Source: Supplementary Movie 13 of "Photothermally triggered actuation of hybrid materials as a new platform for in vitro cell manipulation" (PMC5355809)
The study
The authors built a cell culture surface of stiff polymer microplates standing in a temperature-responsive hydrogel (PNIPAAm) loaded with gold nanorods. A focused 808 nm near-infrared laser is meant to heat the gel locally and so move the plates in a chosen spot. The cells are D1 ORL UVA mouse mesenchymal stem cells, grown on the surface at 31 °C, where the gel is non-adhesive.

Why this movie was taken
It is a segment of one cell micro-manipulation experiment, with the laser pulsed at about 4 mW; gel with 30% v/v nanorod stock. Grey signal in the epifluorescence view is CellTracker Green CMFDA, which labels whole cells. The caption says the microstructures were also imaged at the same location by reflected brightfield; the first and last frames are single-panel fluorescence, so whether and when brightfield appears is unsure. The laser position is not marked in those frames. Playback is labelled 4x speed; the methods give 5 frames per s for fluorescence imaging, but no clock is printed. Scale bar 10 µm.

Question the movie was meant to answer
What happens, if anything, to the shape and position of the cells while the laser is pulsed, and between pulses?

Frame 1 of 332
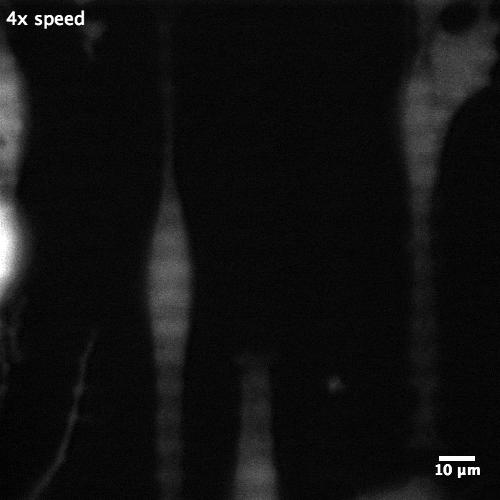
Mesenchymal stem cells anchor through integrin adhesions and pull on them with actomyosin, so their shape depends on where they can attach and how much tension they carry. At 31 °C, just below the temperature at which PNIPAAm typically collapses, the gel is swollen and non-adhesive, leaving the stiff microplates as the likely footholds. Near-infrared pulses should heat the nanorods, shrink the gel locally and shift nearby plates, stretching or slackening any cell attached to them. The experiment asks whether cells follow passively and recoil between pulses, or respond actively, for example by contracting or detaching.

The cells are now spread and strongly polarised. The central one has a spindle body about 12 µm wide, drawn into a very thin process at one end and a broader tail at the other, and its neighbours lie nearly parallel, probably guided by rows of plates. Regular cross-bands along bodies and tails, roughly 8 µm apart, probably mark the plates beneath. CellTracker fills the cytoplasm, so signal partly follows cell thickness: the tails are thin, while the very bright cell cut off by the left edge is either thicker or more heavily loaded, and too little of it is visible to judge its shape. A single frame cannot show whether a pulse is on.

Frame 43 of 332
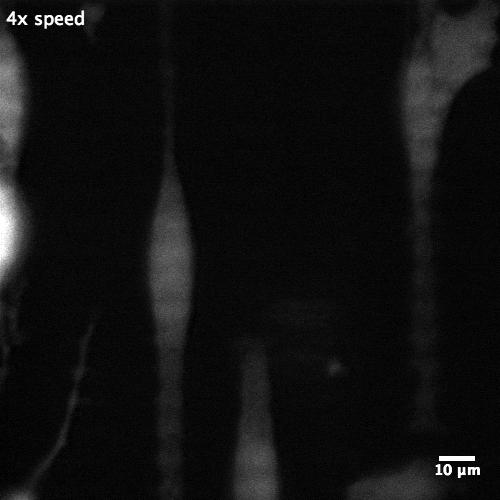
The gel and plates respond to two laser pulses, and the cells follow by a fraction of a micrometre without letting go. A faint streaky haze beyond the tip of the short tail switches on and off within single frames, at frames 12 to 19 and again from 43. It keeps the same place in the optics after the stage moves, so it is probably scattered laser light, a marker of the pulse, not clouded gel. While it is on, the cross-bands on the central cell and short tail smear out, and by frame 29 they are back. That fits plates being displaced by shrinking gel, which in other nanorod gels contracts toward the laser (PMC10498418).

During the first pulse the lower body and upper tail of the central cell bend about 0.3 to 0.4 µm toward the gap between it and the short tail, then return by frame 29 to 36. The short tail narrows by nearly 1 µm at its end, leans toward the same gap and seems to reach 1 to 1.5 µm further along its column, though the fading bands make that length uncertain. The heated gel therefore probably lies in that gap. The central body stays about 12 µm wide, so stretch by attached plates is likelier than active contraction.

All cells and debris shift together by about 4.5 µm between frames 29 and 36, so this is stage movement, not migration.

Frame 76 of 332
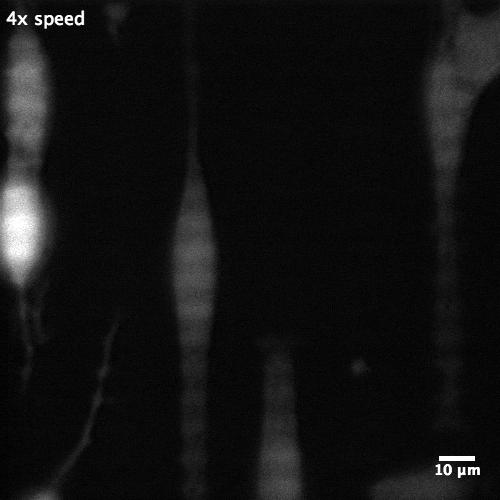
The substrate relaxes after the pulse and the cells go back almost to where they began, which favours passive riding over active contraction. The haze beside the short tail persists to frame 53 and is gone at 54, as if the laser had switched off. The central cell's lower body, held about 0.4 µm toward the short tail during the pulse, returns over roughly 10 to 15 frames, and its cross-bands come back over the same period. Cooling should take only milliseconds, so this slower return fits water re-entering the collapsed PNIPAAm; in thin pNIPAAm films reswelling slows markedly close to the transition temperature (PMC9059119).

The return is not quite complete: the central cell's tail and the end of the short tail each stay about 0.2 to 0.35 µm closer to the gap between them than at the start. Incomplete reswelling is the likely reason, though a small slip of the cells' grip is possible. The short tail's flared tip is clear again, as expected if it still grips its plates. The central body remains about 12 µm wide, with no detachment.

Between frames 71 and 76 everything shifts together by about 6.6 µm, another stage movement, with spacing between cells unchanged. This brings the bright left-hand cell into view: it is elongated, tapers into thin processes and adjoins a banded cell body.

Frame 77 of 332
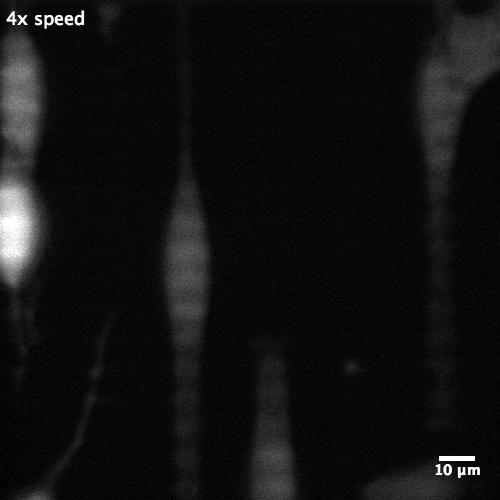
The cells stay attached and keep their shape over this single frame step, with no sign of a pulse acting on them. The spindle cell, its neighbours, the isolated debris and the cross-bands all move about 2 µm in the same direction, with their spacing unchanged. Local gel shrinkage should instead pull nearby plates by different amounts and leave distant cells alone, so this is again the stage moving, partly reversing the previous shift. Even allowing for uncertain timing, mesenchymal stem cells generally crawl micrometres over minutes, far too slowly for this.

The bands remain distinct and no haze surrounds the short tail, whose flared tip is still faintly present, so the gel is probably still relaxed. The central body's slightly broader outline and the softer thin processes are best explained by motion blur, not by cell spreading or retraction.

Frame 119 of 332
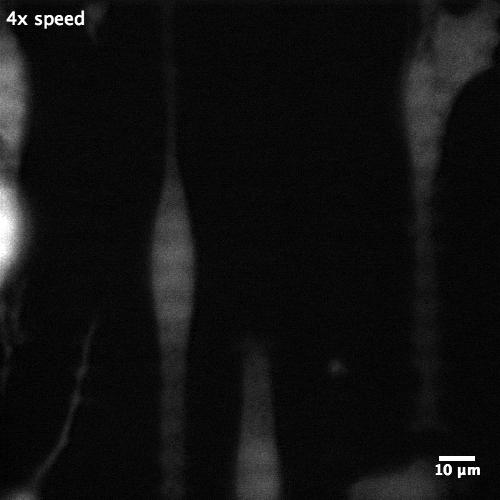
The gel and plates go through two more heating cycles, and the cells ride them out without letting go. The substrate is relaxed through frame 93. The streaky haze that marks the laser is on from 94 to 100 and again from 111 to 116, switching within a frame each time, and both times the central cell loses its cross-bands. The bands are only partly back when the second pulse arrives, so the plates probably had not fully reset.

The cell's position tells the same story. Each pulse bends the central cell's lower body and upper tail about 0.3 to 0.4 µm toward the short tail, and the second starts before the first shift has decayed, carrying the tail about 0.8 µm from its starting line. The end of the short tail narrows by about 1 µm and leans the opposite way. Both movements point to heated gel in the gap between these cells, about 20 µm from the central cell's axis. Refraction by warm gel should vanish with the heat, so the slow return favours real plate movement.

The short tail's flared tip dims during each pulse and returns. The central body stays about 12 µm wide, and the roughly 4 µm shift shared by all cells before frame 84 is stage movement, so no active contraction or detachment is evident.

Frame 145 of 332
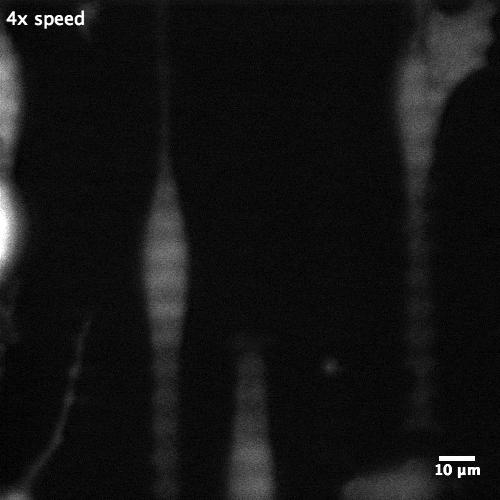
The substrate relaxes from the last pulse and no new one is evident: no haze forms beside the short tail. The cross-bands on the central cell, weak at the start, strengthen over the first several frames and stay distinct along its body and tail. The central cell's lower body eases back toward its original line, leaving its tail still about 0.3 to 0.4 µm nearer the short tail than at the beginning. That fits plates returning slowly as the cooled PNIPAAm takes up water, with the attached cell following.

The short tail's flared tip is again visible as a faint crossbar, so this cell probably still grips the same plate. The central body remains about 12 µm wide, giving no sign of detachment or delayed contraction after the earlier pulses.

All cells and debris are carried together about 9 µm one way along the columns, then about 12 µm back past their start, and finally return. Their spacing is unchanged, so this is the stage, and the brief softening of fine detail during it is motion blur.

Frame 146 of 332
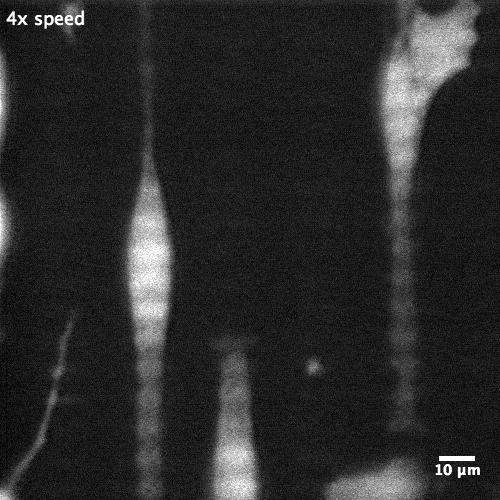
The cells remain anchored and unchanged in shape, and the gel is probably still relaxed, with no sign of a pulse. The central body stays about 12 µm wide with its cross-bands at the same places along it. All cells and the debris move sideways together by about 4.5 µm with their spacing intact, which is stage movement rather than migration or local plate displacement.

The CellTracker signal appears to jump in every cell, but the background and its noise rise too, just as the very bright left-hand cell moves mostly out of view. The display has therefore probably been rescaled; dye content and cell thickness need not have changed.

At this higher contrast, thin crossbars show at the ends of the short tail and the right-hand cell's tail, probably cytoplasm spread along the plates they grip, and still no haze appears. How bright these bars look depends on the display, so a fainter bar alone would not show that a cell had let go.

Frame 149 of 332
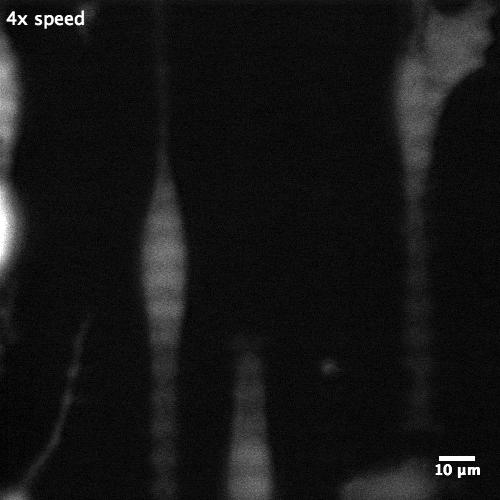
The cells hold their shape and grip, and the gel is probably still relaxed. They stay put at first, then all cells and the debris move about 4 µm sideways in the last frame step, reversing most of the previous shift. The spacing between them is unchanged, so this is the stage again, not plates pulled by local gel shrinkage or cells crawling. The central body is still about 12 µm wide with its cross-bands in the same places, and no haze appears beside the short tail.

CellTracker signal seems to fall in every cell at once, in the same step that the very bright left-hand cell re-enters the view. The background darkens too, which strengthens the case for display rescaling over dye loss or bleaching. The crossbars at the tail tips nearly vanish with it, so their fading here is no evidence that the cells released their plates.

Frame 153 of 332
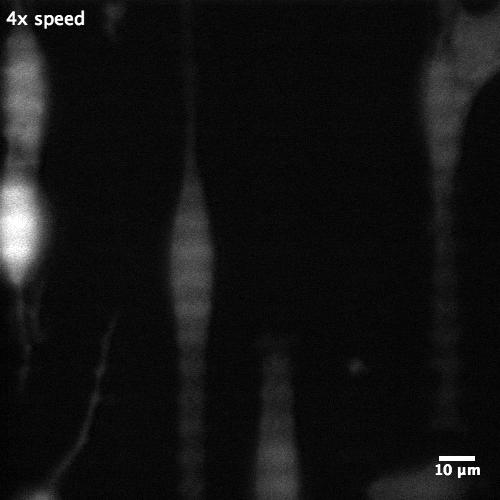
The cells stay anchored and keep their shape, and the gel is probably still relaxed. The central body remains about 12 µm wide with its cross-bands in place, and no haze forms beside the short tail. All cells and the debris are carried sideways together by about 7 to 8 µm, mostly in the first and last frame steps, with their spacing unchanged, so this is stage movement rather than plate displacement or crawling.

The shift brings the left-hand pair into view: a banded body joins a much brighter one through a dim, narrow neck, and the bright body tapers into thin processes. It is probably thicker and less spread than its neighbours, though heavier CellTracker loading remains possible. The other cells dim as it enters, again fitting display rescaling. Faint crossbars still mark the ends of the short tail and the right-hand tail, so both probably keep their footholds.

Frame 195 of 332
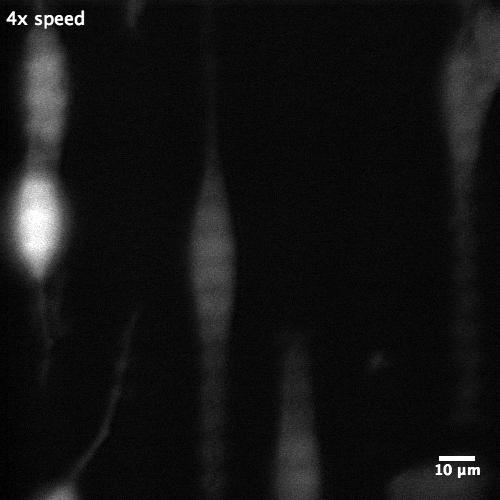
The gel and plates go through another heating cycle, and it moves the cells further than any pulse so far. The haze that marks the laser is on from frame 165 to 174 at nearly constant strength and gone at 175. The stage has meanwhile carried the cells about 4 µm, which probably puts the laser more squarely in the gap between the central cell and the short tail.

The central cell loses its bands, and its lower body and upper tail bend about 0.6 to 0.8 µm toward that gap over several frames. The end of the short tail leans about 0.7 µm the opposite way, narrows by about 1 µm, and its flared tip blurs. The left-hand pair keeps its bands and the right-hand tail's weaken only modestly, so the disturbance fades with distance, as expected of local gel collapse dragging the plates.

Bands and flared tip return by about 181, so the short tail probably kept its foothold. The bend recovers only partly: the central cell's tail remains about 0.5 µm nearer the gap than before this pulse. Incomplete reswelling of the gel is likely, though slow yielding of the cell or a shifted grip is possible. The central body remains about 12 µm wide, so active contraction is still not evident.

At 195 every cell softens together without haze as the stage jerks again, which is motion blur. The total shared shift is about 6 µm.

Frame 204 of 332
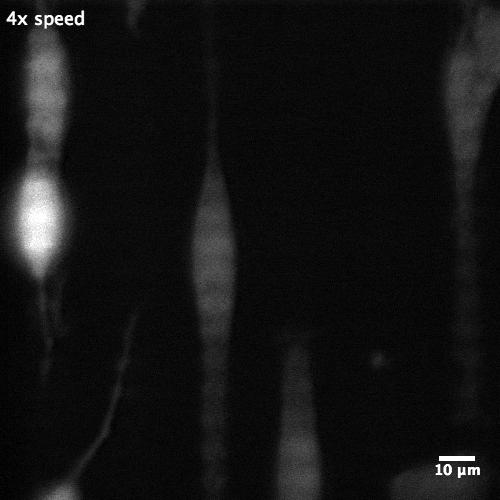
The cells stay anchored and keep their shape, and no new pulse arrives. The cross-bands and thin processes that had softened at frame 195 sharpen in every cell within a frame or two, while no haze forms beside the short tail. A recovery this fast and this widespread fits motion blur at 195, not slow swelling of locally heated gel.

The central cell's tail has not gone back to its line from before the last pulse: it still lies about 0.5 µm nearer the short tail, and hardly changes over these frames. The gel beside it has probably not fully reswollen, although the cell may also have settled into a slightly altered grip. No contraction or sudden recoil follows.

The short tail's flared tip is again a faint crossbar, and a similar one marks the end of the right-hand tail, so both cells probably still grip the plates they held before the last pulse. The central body remains about 12 µm wide, and the narrow neck joining the left-hand pair is intact. All cells and the debris jerk together by about 4 µm at frame 197 and return, then move about 2 µm at 204, which is stage movement.

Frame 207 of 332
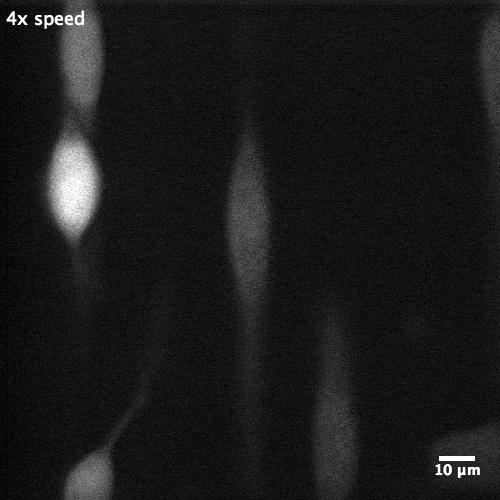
The cells appear unchanged in shape and still in place; what changes is the depth at which they are viewed. Every cell is carried about 10 µm in one frame step and about 3 µm more in the next, with spacing kept, so the stage has moved. All blur at once, then the thick bodies regain crisp edges by frame 206 while the cross-bands, thin processes and debris stay faint. No haze appears, so a focus change explains this better than a pulse.

The focal plane probably now sits above the plates, through the cell bodies. That suggests the bodies bulge upward while the tails lie flat at plate level, and it strengthens the case that the bands come from plate contact. The lower-left cell's process is sharp near its body and fades outward, as if sloping down to its foothold.

The central body remains about 12 µm wide and the left-hand pair's neck is intact. The missing tail crossbars are no evidence of release. At 207 the cells dim and noise rises everywhere, probably an exposure or illumination change.

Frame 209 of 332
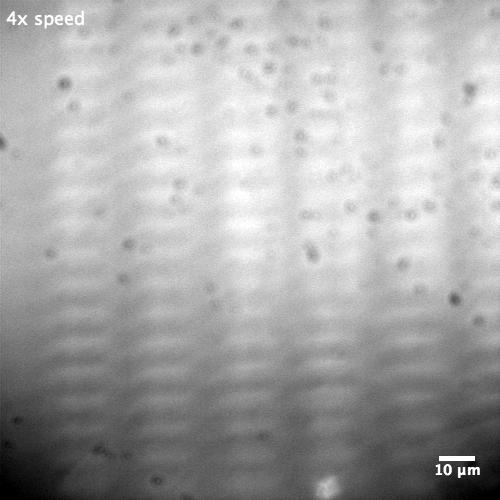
The substrate explains the cells' parallel shapes: stiff plates form regular columns, and the mesenchymal stem cells lie along them, each spanning many plates. The view has switched to reflected brightfield, where the plates repeat about every 8 µm within a column, matching the cross-bands in the CellTracker images. This strongly supports those bands as plate contacts. Columns lie about 23 µm apart, and the left-hand pair, central cell and right-hand cell had each occupied one, allowing for a few micrometres of stage movement. Adhesion to successive plates, with non-adhesive gel between columns, probably guides this alignment. The lower-left cell's slanting process seems to bridge two columns.

The plates are crisp at frame 208 and soft at 209 in every column, which indicates refocusing; no plates close up or tilt locally, so no pulse is evident. The cells cannot be made out in these two frames, so their response cannot be judged. The dimming at 207 probably belonged to this switch.

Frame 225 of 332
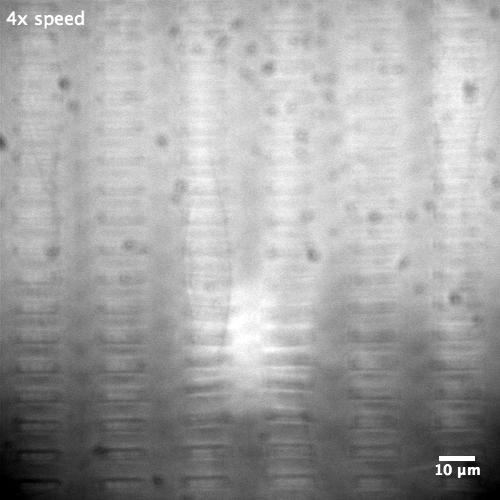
The gel contracts under a laser pulse and drags the flanking plates with it, starting within a single frame. The gel and plates are quiet from frame 212 to 222, after refocusing and a shared stage shift of about 11 µm. At 223 a bright patch, with a core about 10 µm wide and 30 µm long, fills the gap between two columns at almost full strength. Plates in both flanking columns jump toward it and keep moving, reaching about 2 to 2.5 µm by 225, while the outer columns hold still. The patch's immediate onset makes it mostly laser light. The plate movement is the evidence that heated PNIPAAm is collapsing and pulling plates inward, as nanorod gels elsewhere contract toward the laser (PMC10498418).

The patch lies in the gap between the columns of the central cell and the short tail, exactly where both cells bent during the CellTracker pulses. That supports their movement, and at least part of the band loss, as plate-driven.

Fine, gently curved lines about 11 µm apart now run along the column left of the patch, matching the central cell's body. If they are its edges, the body remains extended, but grip on individual plates cannot be judged.

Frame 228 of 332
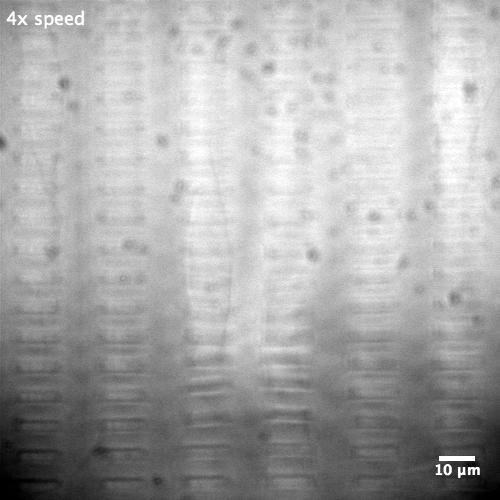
The laser appears to switch off while the plates stay displaced, which separates the light from the movement it causes. The bright patch persists through frame 227 and drops to a faint glow at 228, probably because the laser stopped partway through that exposure. The flanking plates have gone on moving during the pulse and are still at full displacement, about 2 to 3 µm toward the heated spot. They are crowded and tilted, with inner ends angled toward the spot in mirror image on either side, while the outer columns remain regular. Heat should leave this small volume in milliseconds, so the plates are probably held by collapsed PNIPAAm that can reswell only as water flows back in.

The fine curved line that probably marks the central cell's edge still runs past the heated spot with little change in course. The cell therefore seems to remain extended, without visible retraction or recoil, though its grip on individual plates cannot be judged.

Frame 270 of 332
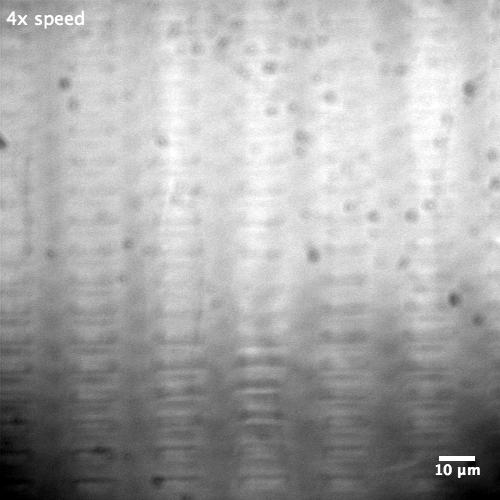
The gel recovers from the last pulse and then contracts again around a different part of the plate array, while the cell edges that can be seen hold their course. The tilted plates have partly levelled by frame 235 and look nearly regular by 242 to 256, a gradual return that fits water re-entering the cooled PNIPAAm.

The stage then carries the array sideways by about 7 to 8 µm overall, placing the short tail's plate column close to the laser spot. From frame 262 to 266 a bright patch nearly 30 µm wide covers that column and the gap beside it, and it is gone by 268. The plates there are pulled about 2.5 to 4 µm toward the spot and at 270 remain crowded and fairly level. The central cell's column moves less than in the last pulse, and the columns beyond look regular. Gel probably shrinks toward the hot centre, so plates centred on it bunch along their column instead of tilting from the side.

The fine line that probably marks the central cell's edge shifts with its column and stays extended beside the heated zone. No retraction or recoil is evident, though plate grip cannot be judged.

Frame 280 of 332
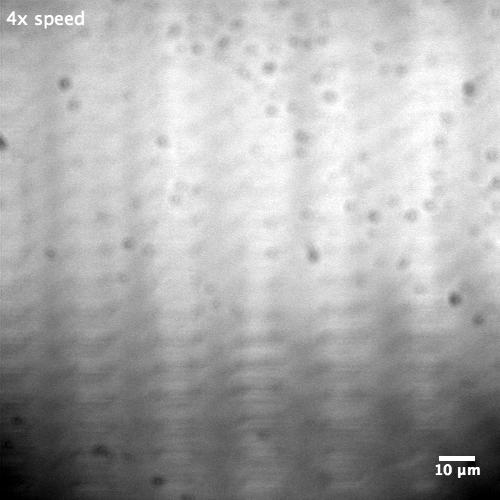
The gel is probably still relaxing from the last pulse, and no new contraction is evident. Plates in the heated column remain somewhat crowded through frame 273, then spread further by 275 to 277, having regained most but not all of their spacing, while no bright patch returns. This again fits slow water re-entry into cooled PNIPAAm.

The fine line that probably marks the central cell's edge stays beside that column through frame 277 with no visible retraction or recoil. As the plates ease back, the cell therefore seems to remain extended and to tolerate the movement passively.

At frame 278 the plates soften in every column, sharpen again at 279 and soften once more at 280, while the columns stay in place. Local gel collapse should not blur distant columns so uniformly or so briefly, so this is refocusing; losing the fine line is no evidence of detachment. Plate recovery and cell grip cannot be judged at frame 280.

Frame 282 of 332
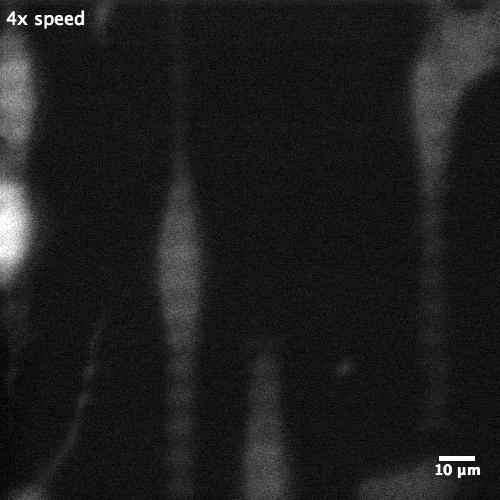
The mesenchymal stem cells have come through both pulses recorded in brightfield still extended and in their places along the plate columns. With CellTracker back at frame 282, the central body is still about 12 µm wide with its thin process and banded tail, and the narrow neck joining the left-hand pair is intact. Faint crossbars again mark the ends of the short tail and the right-hand tail, so both cells probably kept their footholds.

This strengthens the case for passive riding: the adhesions and cell body seem to tolerate local plate movement without lasting contraction or release. Brief strain or recoil during the pulses could have gone unseen, because most of each cell was invisible then.

No new pulse is evident: the tail bands are present and no haze lies beside the short tail, so the gel is probably relaxed. The patchy brightness at frame 281 most likely reflects the illumination changeover rather than heating.

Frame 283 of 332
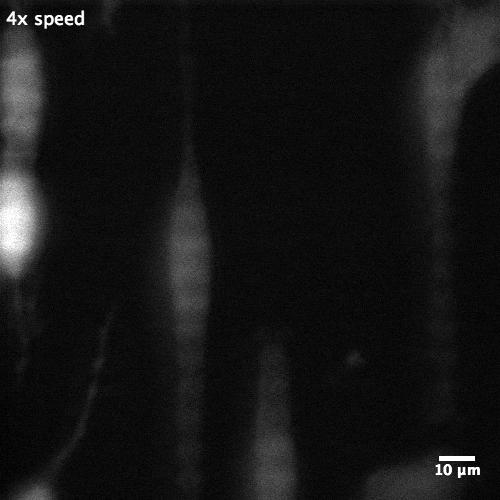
The cells remain anchored and extended one frame step after CellTracker imaging resumes, with no delayed recoil from the brightfield pulses and no sign of a new one. Every cell and the debris move diagonally together by about 2.8 µm with their spacing unchanged, which is stage movement; crawling is far too slow, and local gel shrinkage would move nearby plates unequally.

The central body is still about 12 µm wide, and its cross-bands, like those on the upper cell of the left-hand pair, remain visible although no clearer than before; the halo along the cell edges suggests motion during the exposure. The neck joining the left-hand pair is intact. No haze lies beside the short tail, so the gel is probably relaxed.

The other cells dim along with the background as more of the bright cell enters view, again fitting display rescaling. The fainter tail-end crossbars therefore do not indicate release.

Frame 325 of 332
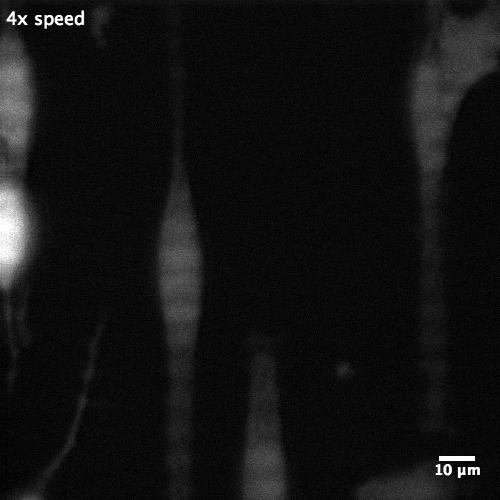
The gel and plates go through one more pulse and relax again, and the cells bend with them and stay attached. The substrate is relaxed to frame 303. The haze that marks the laser is on from 304 to 311 and gone at 312. During it the central body's bands almost vanish and its lower body bends about 0.4 µm toward the gap beside the short tail. The end of the short tail narrows by about 1 µm, seems to reach 1 to 2 µm further along its column, and its flared tip blurs. By 318 the bands are partly back, and by 325 bands and tail-end crossbars are distinct again, so the cells probably kept their footholds.

While its bands are missing, the central body keeps a crisp outline about 12 µm wide, and the left-hand pair keeps its bands. That argues against whole-field defocus. The bend eases only gradually after the haze has gone, so plate movement explains it better than refraction by warm gel.

Most of the bend has reversed by 325, but the central cell's tail still lies about 0.8 to 0.9 µm nearer the gap than at the start of the movie, a small offset built up over successive pulses. Incomplete gel recovery is the likely cause. No cell shows contraction, release or sudden recoil. The roughly 10 µm shared movement along the columns, later mostly reversed, is the stage.

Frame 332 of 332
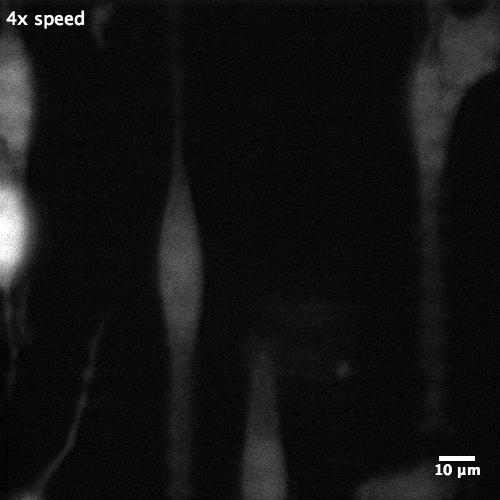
The gel starts another collapse as a laser pulse arrives, and the movie ends before it recovers. The substrate is relaxed through frame 329. At 330 the haze that marks the laser appears within one frame beyond the short tail, while the central cell's bands are still visible; they fade through 331 and are nearly lost by 332. Over the same frames its lower body bends about 0.3 µm further toward the gap beside the short tail, and the short tail narrows to a slimmer point as its flared tip blurs. Heat should cross these tens of micrometres of wet gel in milliseconds, so this lag fits water leaving the shrinking network and plates moving better than instant refraction, though continued warming could contribute.

The right-hand tail's bands also weaken modestly, as in earlier pulses, so a mild disturbance reaches that far. Distant fine processes stay sharp, arguing against overall defocus.

The central body keeps its outline, about 12 µm wide, and no cell retracts. Across the movie, the cells appear to be pulled passively by each pulse and released between pulses; recovery from this last one is unseen.

